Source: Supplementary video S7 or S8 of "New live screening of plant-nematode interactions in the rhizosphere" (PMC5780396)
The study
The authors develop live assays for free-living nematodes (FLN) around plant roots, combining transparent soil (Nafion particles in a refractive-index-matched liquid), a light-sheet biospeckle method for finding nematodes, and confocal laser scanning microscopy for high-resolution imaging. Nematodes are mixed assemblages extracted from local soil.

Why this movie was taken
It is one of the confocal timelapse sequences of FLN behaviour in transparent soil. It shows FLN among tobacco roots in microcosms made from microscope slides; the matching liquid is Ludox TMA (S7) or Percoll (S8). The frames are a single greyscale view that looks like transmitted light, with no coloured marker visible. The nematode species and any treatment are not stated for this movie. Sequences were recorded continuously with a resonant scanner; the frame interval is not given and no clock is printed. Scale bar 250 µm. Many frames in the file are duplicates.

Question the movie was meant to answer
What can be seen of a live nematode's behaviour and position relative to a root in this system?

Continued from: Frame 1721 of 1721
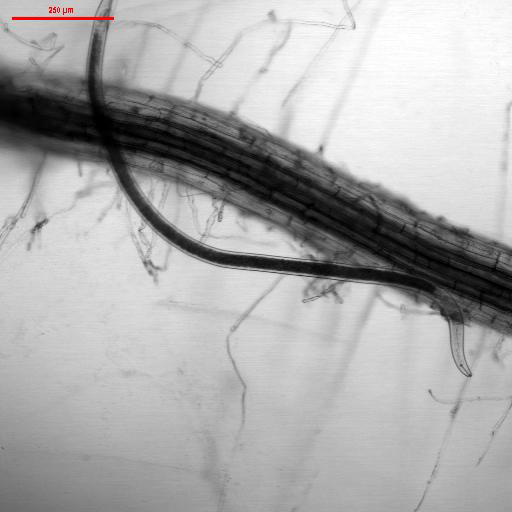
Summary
A tobacco root provides a firm surface fringed with flexible root hairs, and a free-living nematode roughly 1.5 mm long moves among them. The animal probably bends by contracting opposing muscles in sequence against its pressurised body cavity. Its clear front, about 220 µm long, repeatedly searches and starts new bends, which pass toward the tail. A dark rod about 30 µm long in the tip, with a rounded base, is probably a stylet and marks this end as the head.

No clock is given, so times are frame numbers. Early bends (1–297) gave little advance, while the head swept over the root and then swung off it. The animal then gained ground (513–809). It next swung its head nearly across the root, along the stele and back, with little body progress (809–1277), then turned its head into the liquid (1289) and gained ground again along the flank (1289–1573). Deep bends followed (1589–1661), and finally the head turned out of the root margin (1697–1721).

From first to last frame, the gut boundary moved about 0.5 mm, and roughly that much extra body came to lie ahead of the root crossing, so the animal really slid forward as well as reshaping its loop. Hairs bent as the body passed, while the root stayed visibly intact.

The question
The movie answers the question partly. It clearly shows the nematode's undulation, head searching and projected position on and beside the root. Frame 513 shows the clear front meeting the hair bases, 809 and 893 the head lying across the root, 1277 the trunk overlapping the root with the tapered tail in view, and 1573 a deep bend behind a nearly still tip. Frame 1721 shows the front free again and farther along the root.

Hair displacement supports contact, notably at 293–513 and 1453. The head can be traced faintly over the cell files for most of each overlap, and its intact front emerges at 297, 1289 and 1697, which makes entry unlikely. Its depth relative to the root is unresolved. A stylet-like rod is visible, even where the tip meets a root hair before frame 513, but no clear thrust, feeding or entry is seen. Species and speed cannot be determined.

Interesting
1. Real progress comes in two main bouts, about 180 µm between 513 and 809 and about 160 µm between 1289 and 1573, and in both the trunk spends much of the time lying alongside the root. While the body loops over the root (809–1277), similar waves bring little gain. The flank may give better purchase. I am sure of the difference but not its cause, with only two bouts. Three-dimensional tracking with and without roots, or with inert fibres, would test this.

2. Some root hairs stay kinked after the nematode passes; straight hairs on the root's far side were bent as its rear swept by between 189 and 293, and kept that shape to 1721. Hairs may be dead, lastingly deformed or snagged on neighbours. The timing makes the animal the likely cause, but why the shape persists is not shown. Viability dyes, imaging of cytoplasmic streaming and bending with a microneedle could separate these.

3. The stylet-like rod suggests an animal that could pierce cells. Plant-parasitic nematodes need a stylet to feed (PMC5697168), but some fungal feeders and predators have one too. The strongly opaque gut could reflect lipid stores or recent food. I am confident of the head-tail assignment but not of the diet. Faster, higher-magnification imaging of the mouthparts, lipid staining, labelled prey or microbes, and DNA barcoding of the recovered animal would test diet and identity.

